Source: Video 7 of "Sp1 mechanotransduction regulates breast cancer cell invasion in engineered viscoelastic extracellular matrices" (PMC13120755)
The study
The authors embed human mammary cells in 3D alginate-collagen I hydrogels whose stiffness (soft or stiff), stress relaxation (slow or fast) and collagen density (low 0.5 or high 2 mg/ml) are set independently, giving eight matrices, and test how these properties affect cell shape, invasion, migration and gene expression.

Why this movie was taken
It is one of eight live-imaging movies of single MDA-MB-231 metastatic breast cancer cells, apparently one per matrix. The caption does not name the matrix; from the numbering of the other movies it is probably soft, fast relaxing, high collagen, but this is unsure. Cells (white) carry the membrane dye R18; the collagen and alginate are not shown. Single panel, confocal, 10x objective, maximum projection of a 100 µm thick stack, filmed on day 2 after encapsulation for about 16 h. About 67 time points; the printed clock runs 0:00:00 to 0:01:06, which does not match 16 h and probably just counts frames. Scale bar 200 µm.

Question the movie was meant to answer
How do the cells' shapes and positions behave over time in this matrix?

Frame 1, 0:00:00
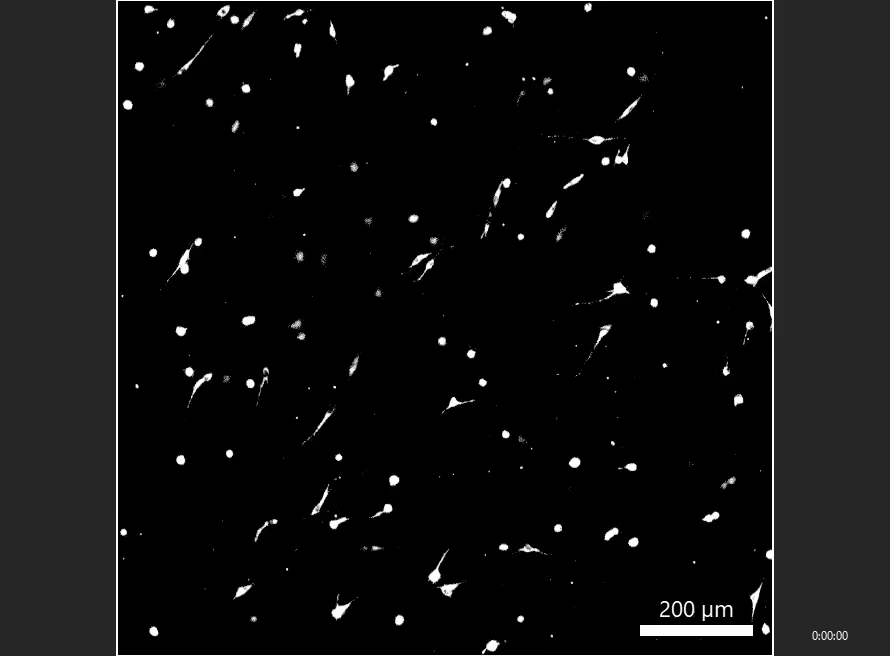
These are single MDA-MB-231 cells, a mesenchymal-like metastatic breast cancer line, held in an alginate–collagen I gel that the membrane dye R18 leaves unseen. In other work, such cells grip collagen through β1 integrins, push out actin-driven protrusions and pull with actomyosin. Alginate offers mammalian cells no adhesion sites, and they cannot digest it, so advance should depend on whether the mesh yields: a fast-relaxing gel flows under sustained force and lets a protrusion widen its path. The experiment asks whether cells here can use their shape to travel.

After about two days, the population is split. Many cells remain compact spheres roughly 15 µm across, while many others have already polarised into spindles or bodies with one or two thin processes, the longest reaching about 100 µm or more. The matrix therefore permits spreading, at least locally. Many elongated cells share a diagonal axis, perhaps following aligned collagen, though the fibres are not shown. The round cells may be poorly attached, confined, preparing to divide or dying; some may simply extend in depth, which the projection hides. Most cells sit apart, so their shapes probably reflect matrix contact more than cell–cell adhesion. Migration cannot yet be judged.

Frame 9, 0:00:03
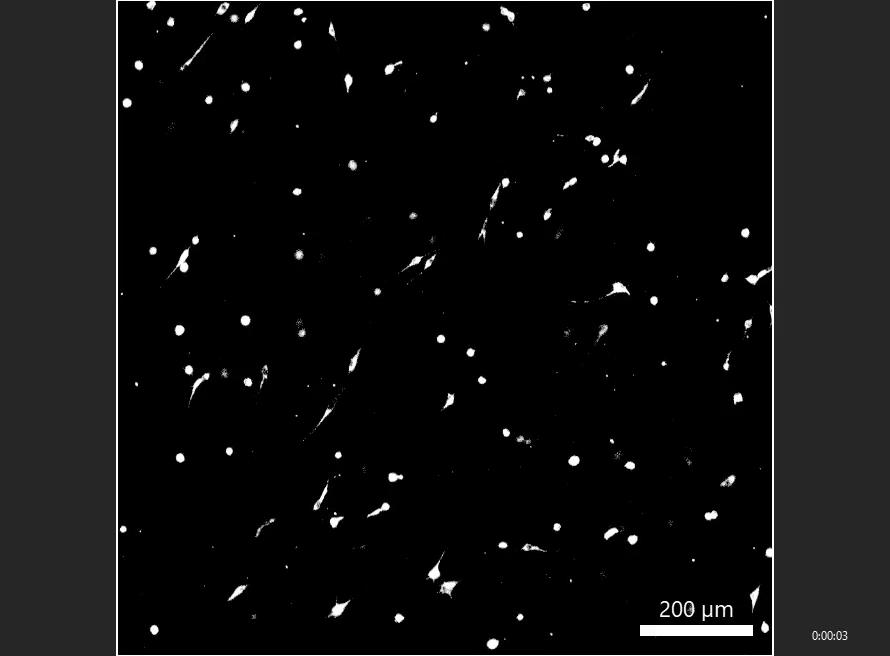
Roundness and elongation look like interchangeable states: over roughly 45 minutes, if the 67 time points span 16 h, several polarised cells retract processes while nearly all the spheres stay put. A two-process cell near the centre shortens its body and draws toward a compact shape, and two neighbouring spindles in the upper right shorten. Probably their adhesions release and actomyosin pulls the membrane in, although very thin processes could also simply become too faint to detect.

One long bipolar cell swells, rounds up while a remnant of its process persists, and then becomes two touching bodies. This order fits mitotic rounding and division, but a large bleb or an overlapping neighbour remains possible.

Close to it, another spindle travels about 30 µm along nearly its own long axis, so at least some paths through the gel permit real movement, probably by integrin-based traction on collagen. Elongation alone does not ensure travel: several other spindles barely move.

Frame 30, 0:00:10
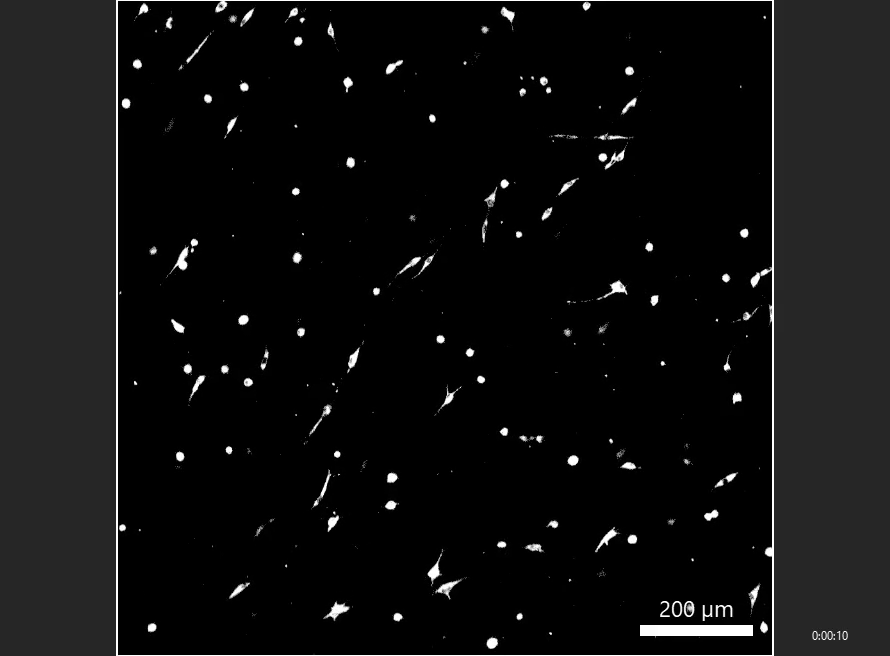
Polarisation now outweighs retraction, over roughly 1.7 h by the same time estimate. The touching pair with the process remnant, the probable division, re-spreads along the remnant's axis: one body extends along the remnant, the other flattens and pushes out the opposite way, and they draw apart into two separate lengths with a dark gap of about 25 µm, together spanning about 150 µm. This favours daughters re-adhering after mitosis over a bleb, although a bridge too thin to detect could still join them. The fixed line, oblique to most neighbouring spindles, suggests that they reuse a path or collagen tract left by the mother.

Elsewhere, a sphere on the left becomes a tapered body, and several short cells lengthen into spindles, probably as actin protrusions gain integrin grip. A spindle in the lower centre meanwhile becomes a sphere, and a two-process spindle left of centre rounds up briefly, then sends a thick process back out, so switching runs both ways, as the last note proposed.

Migration remains modest and is already reversible: the spindle that had advanced near the dividing cell backs up about 25 µm, almost to its starting place. Most spheres and many elongated cells hold position, so reshaping outpaces travel.

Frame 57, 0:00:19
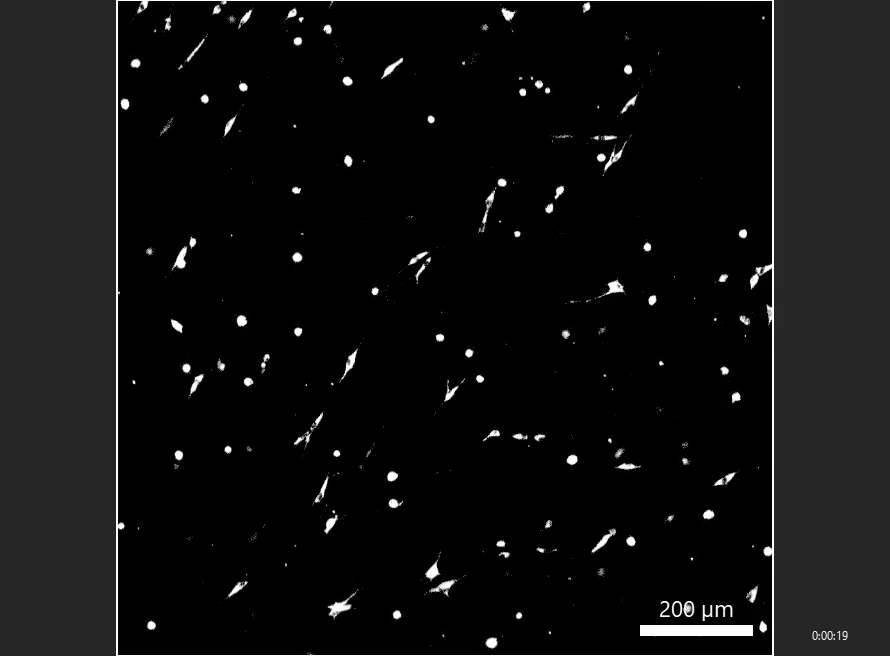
Polarisation and retraction now run side by side, over roughly 2 h by the same time estimate. A sphere in the lower centre shows the steps: it sends out one thin process, which lengthens while the body stays round, then the body tapers and shifts about 15–20 µm toward it. The protrusion probably grips collagen before actomyosin pulls the cell body after it.

Left of centre, the spindle that had re-extended thickens at its lower end, forks, and moves its bulk about 35 µm that way. It may be probing two paths, although overlap in depth could mimic a fork. In the lower centre, a compact cluster parts into two small bodies about 65 µm apart, either overlapping cells separating or a division that was not resolved.

Meanwhile, two neighbouring spindles in the upper right round up into compact bodies, as does a cell near the top. Retraction is likely; without visible doubling, mitosis remains unproven.

The probable daughters keep their axis and the dark gap between them, but one end withdraws slightly and the opposite, thinner one shrinks and fades. Most spheres still do not move, and even strongly polarised cells mostly stay within a body length or so.

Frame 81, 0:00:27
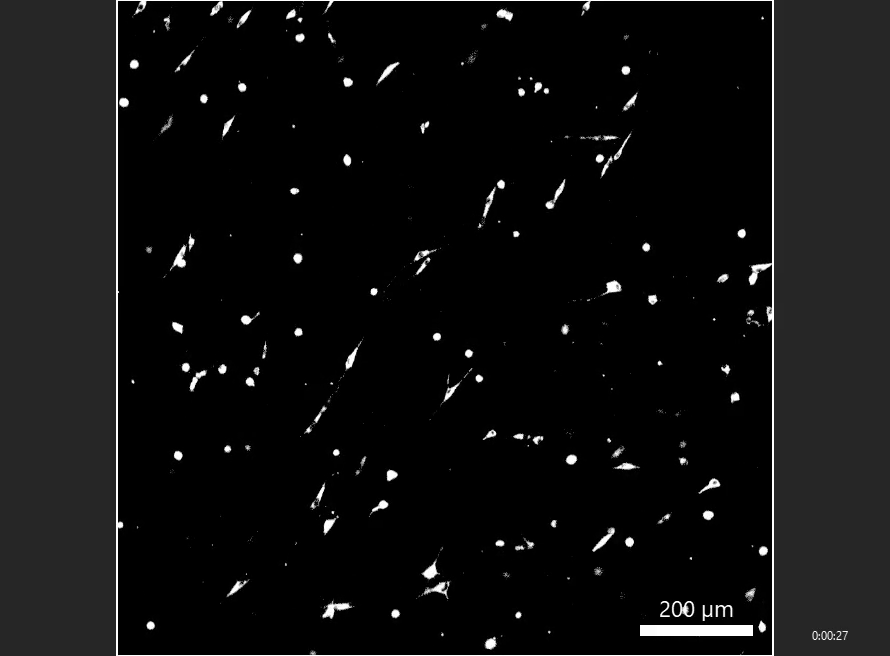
Polarity here looks exploratory and reversible, over roughly 2 h by the same time estimate. A round cell in the lower centre withdraws a short process from one side, then extends a longer one on the opposite side, and its body shifts about 20 µm that way. Probably the first process failed to hold while the second gained integrin grip on collagen, letting contraction pull the body along. A sphere at left also sends out a thin process but moves less than 10 µm, so protrusion alone does not secure travel.

The forked spindle loses its fork and becomes a slender body, joined by a faint strand to the spindle ahead on the same diagonal. This fits settling on one path, perhaps a shared collagen tract, although contact is unproven.

In the upper right, one of two compact neighbours elongates again, so its rounding was probably temporary retraction rather than death. The two small bodies in the lower centre come back together.

The probable daughters keep their axis, but the gap between them closes as the thinner one draws in toward the other. They may be overlapping again, or the thinner one may have been a long process; this weakens the case for two cells. Most spheres remain in place, so local grip or confinement may still limit migration.

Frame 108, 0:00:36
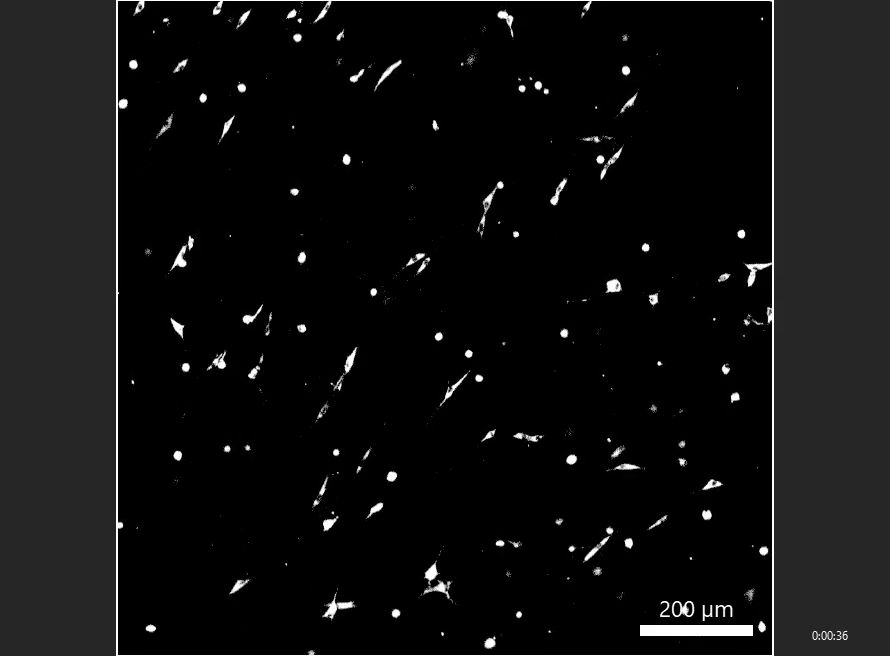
Cells move in two ways over roughly 2 h by the same time estimate. At left, stretch-and-retract migration is clear: an irregular cell reaches toward a neighbouring sphere, trails a long tail, then gathers its bulk beside it, about 40 µm from where it started. Probably its front grips collagen before rear adhesions release and actomyosin pulls in the tail. The two now overlap, but depth may separate them, so attraction or adhesion is unproven.

In the lower centre, one of the two small bodies travels about 75 µm away from the other while staying mostly compact, only about 15 µm across. This suggests amoeboid-like movement with little grip, although it could be a fragment rather than a whole cell.

A central cell loses one arm of its fork and becomes a single slender spindle, the second such case, which supports choosing between paths. On the shared diagonal, the rear spindle draws about 20 µm closer to the one ahead.

Grip is also lost: an angular cell on the right loses most of a process of about 70 µm, leaving faint fragments that may be thin, still attached membrane. Its body barely moves. The probable daughters also draw in, to a single stretch about 60 µm long. Most spheres stay put.

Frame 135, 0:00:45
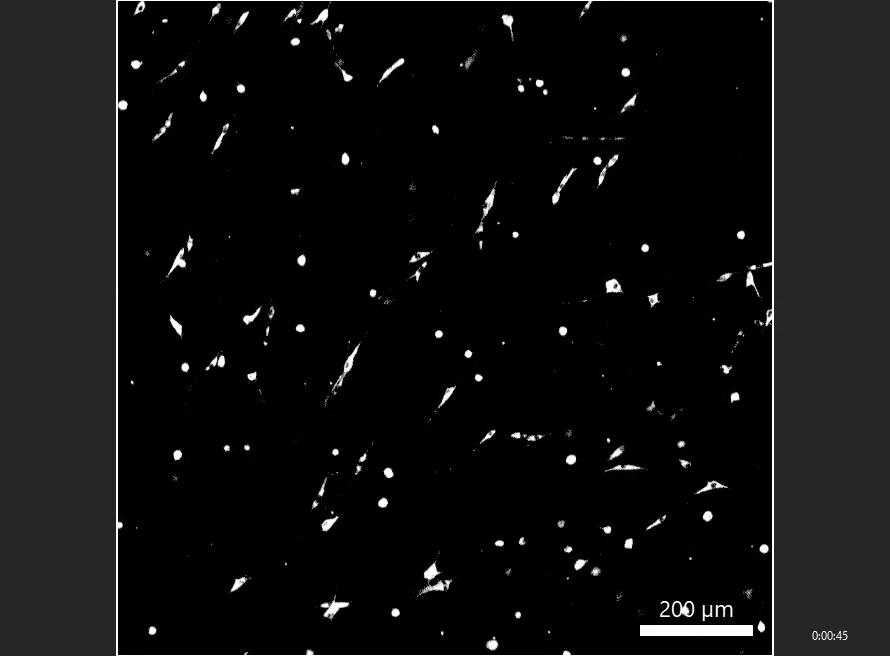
Retraction produces two outcomes here, displacement and rounding, over roughly 2 h by the same time estimate. In the lower right, a spindle draws in its upper end while its lower end nearly holds, gathering its bulk about 35–40 µm along its axis. Probably the front stays gripped on collagen as rear adhesions release and actomyosin contracts. A central spindle likewise withdraws its process beside a sphere and shifts about 20 µm the opposite way.

A tapered cell in the lower centre instead becomes a smooth sphere within about 45 minutes, shifting 15–20 µm toward its round neighbour, and stays round. Mitotic rounding is possible, but no division follows here; loss of grip fits equally well.

Spreading continues elsewhere: in the upper right, the probable daughters thin from about 60 to over 110 µm along the same oblique line they used after the early division. The common diagonal is thus not the only permitted path, and this one is used again. Their dye now lies in a row of dim beads and its total falls by about 40%, so they may be leaving the imaged depth or breaking up. Most spheres still hold position.

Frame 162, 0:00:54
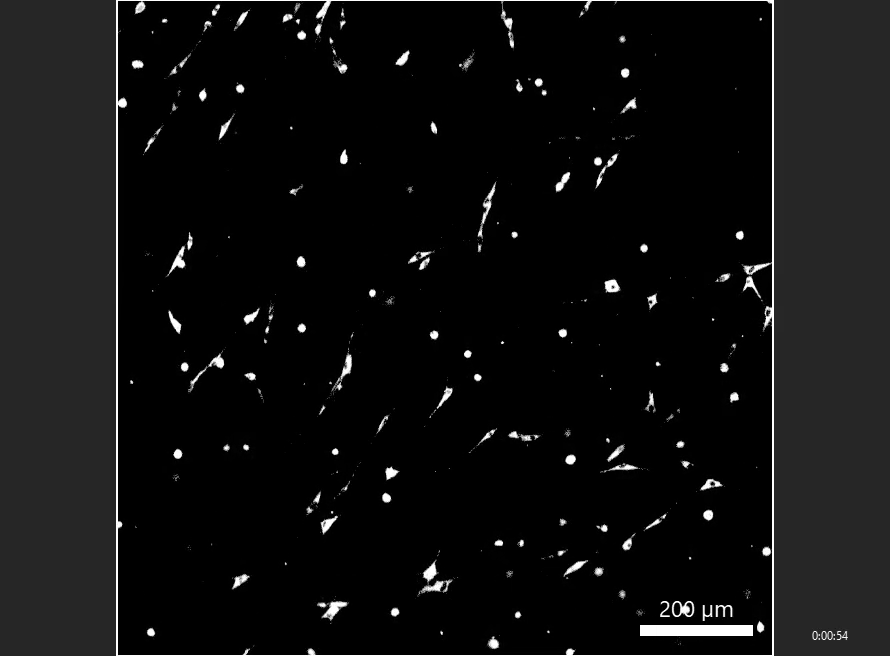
Stretching reaches farthest here, over roughly 2 h by the same time estimate, and it follows the common diagonal. In the lower centre, a spindle moves most of its membrane about 70 µm along that axis, while a smaller rear piece slides about 40 µm the opposite way, with only faint dots between, so together they span about 175 µm. The gel thus lets a cell reach far beyond one body length, but this is not yet net travel, because the rear has not followed. An aligned collagen tract could guide it, with both ends gripped and pulling apart; two separating cells remain possible.

At upper left, a spindle likewise stretches to about 120 µm, then gathers its bulk at one end, about 30 µm from its start, while the other end stays behind as a separate, faint piece.

The left cell overlapping the sphere extends about 75 µm back toward where it came from, which weakens the case for lasting attraction; the sphere itself could instead own this process.

At the top edge, one cell draws its body about 20 µm along its own process, as expected when a gripped front pulls the body after it; a neighbouring spindle slides almost out of view. Most spheres still stay put.

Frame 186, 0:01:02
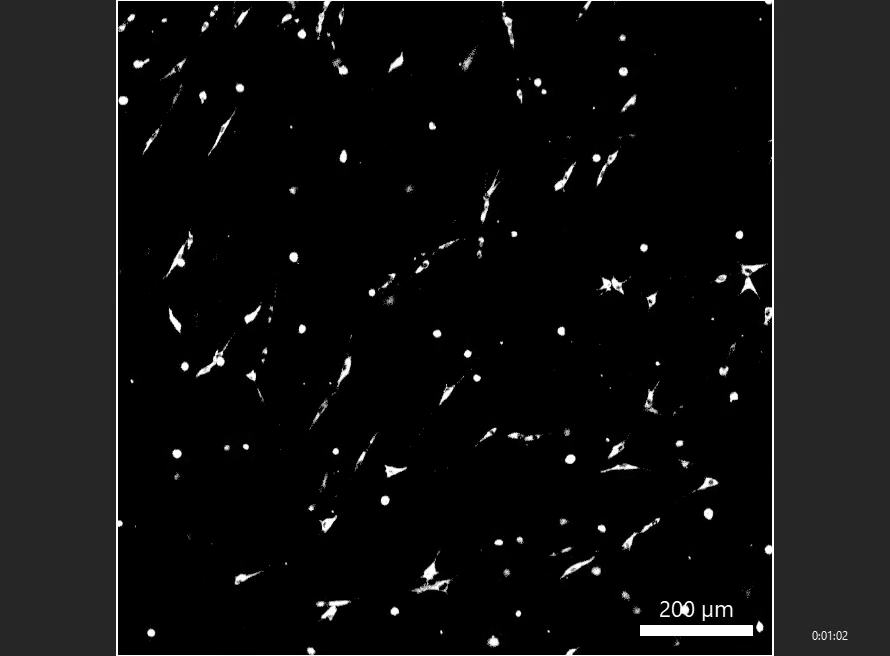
Division and renewed spreading are clearest here, over roughly 2 h by the same time estimate. An angular cell right of centre rounds into a bright sphere, and within about 45 minutes becomes two touching bodies, later star-shaped. This sequence strongly fits mitotic rounding and division, although chromosomes are not labelled. One daughter at once sends a process to the faint fragments left by the mother's old process, so a thin strand probably survived and guided re-spreading.

Stretching also proves reversible. The diagonal spindle sends its bulk about 60 µm back the way it came. Its trail refills and joins the rear piece in one continuous strand, so it was probably a thin, still-attached process rather than stranded membrane. Contraction at either gripped end could choose the direction.

In the centre, one of two adjacent spindles pulls out along an oblique line and parts into two bodies of similar size, which move about 65 and 55 µm in opposite directions, one toward a sphere. In collagen, over a quarter of MDA-MB-231 cells divide while elongated [PMC4872764], so this may be division, but an over-stretched cell with a thread too thin to see fits as well.

Beside the left sphere, the elongated cell now reaches past it on both sides while the sphere stays round, making a separate cell likelier than a process from the sphere. Most spheres remain fixed.

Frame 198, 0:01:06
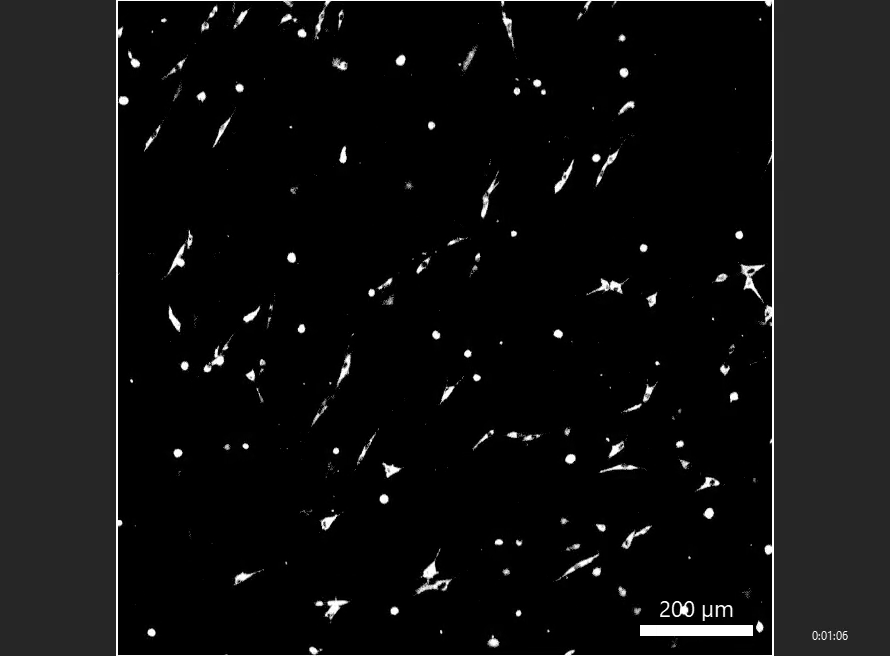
Spreading continues to compete with rounding through the final interval, roughly 1 h by the same time estimate. The probable daughters right of centre push thin processes outward in opposite directions, lengthening the pair from about 50 to 75 µm while their bodies stay together. This strengthens the post-mitotic reading: each cell probably regains integrin grip and polarises away from its sister.

Near the right edge, the lower of two star-shaped cells extends a process almost to a neighbour, but contact is unproven. Another cell reorganises an angular body into a curved spindle by extending one arm.

Near the top, a spindle becomes a smooth sphere, through retraction or mitotic entry; the movie ends before that can be settled. Beside the left sphere, the elongated cell withdraws its lower end, so reaching past the sphere was temporary.

Most spheres remain fixed to the end. This matrix therefore permits rapid shape switching and, for a minority, directed but reversible travel.

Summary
Clock times convert to hours only if the 67 frames span 16 h. MDA-MB-231 cells here switch between rounded and elongated states. Membrane dye shows shape only, so the machinery is inferred: probably actin protrusions grip collagen through integrins, and actomyosin pulls in the body or rear. At the start, compact spheres about 15 µm across share the gel with spindles, many on one diagonal, which stays the same throughout. By 0:00:10 (about 2.4 h), some cells have lengthened while others rounded up, a probable dividing cell has re-spread along its old axis as two separate lengths, and one spindle has gone about 30 µm out and nearly back. From 0:00:19 to 0:00:36 (4.6–8.7 h), cells tested and withdrew processes, some shifted their bulk 20–40 µm, and one small compact body moved about 75 µm. Around 0:00:54 (13 h), one spindle stretched to about 175 µm along the diagonal, carrying its bulk about 70 µm, then largely reversed by 0:01:02 (15 h). Near the end, an angular cell right of centre rounded up and became two touching bodies within about 45 minutes; these were spreading apart at 0:01:06. Most spheres barely moved throughout.

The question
The movie answers the question partly. Shapes are dynamic and reversible: frames 0:00:00, 0:00:10 and 0:00:36 show cells gaining, losing and redirecting processes. About a third of the cells are elongated at both the start and the end, so individual switching leaves the population mix nearly steady. Positions change much less. Most cells stay within about a body length, while a minority travel tens of micrometres, and reversal limits net progress: the stretched spindle of 0:00:54 ends within about 20 µm of where it began. Most spheres keep nearly the same places from 0:00:00 to 0:01:06, apart from a shared drift of about 10 µm across the whole field.

Three sister movies from the same study (Videos 3, 5 and 8) have fewer elongated cells, about 1–15% in their first and last frames, so this matrix looks relatively permissive for spreading. The movie cannot show which matrix property causes this: the matrices are unnamed, and the collagen and alginate are unseen. The projection hides movement in depth, and dim processes may escape detection.

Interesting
1. Many spindles share a diagonal axis, although some lie obliquely. Aligned collagen, perhaps set by gel casting, could guide them. The cell alignment is clear; its cause is a guess. Collagen reflectance or second-harmonic imaging, with the casting direction changed, would test it.

2. Fixed spheres persist near active spindles. They could be poorly attached, confined, quiescent or dead. I am confident of the two behaviours, but not of the cause, and some spheres do spread. A viability dye, active β1-integrin staining and local collagen imaging would separate these possibilities.

3. Cells seem to reuse their paths: the stretched spindle reversed along its trail, the early probable division spread twice along the mother's axis, and a daughter of the late division reached at once to the faint remains of its mother's process. The gel may keep a deformed channel, as MDA-MB-231 cells can open in plastic alginate–basement membrane gels [PMC6175826], or an attached process may simply act as the track. Confidence is moderate that paths are reused, low for the cause. The late division is convincing; the early pair separated, closed its gap and had almost faded from view by 0:01:06. A histone reporter plus embedded beads would confirm division and reveal lasting deformation.

4. Several spindles came to look like two bodies with a dark gap between them. One pair rejoined as a single strand, while others were still apart at the end. Division, overlap and a middle too thin to detect are not separable with membrane dye alone; a nuclear label would decide.

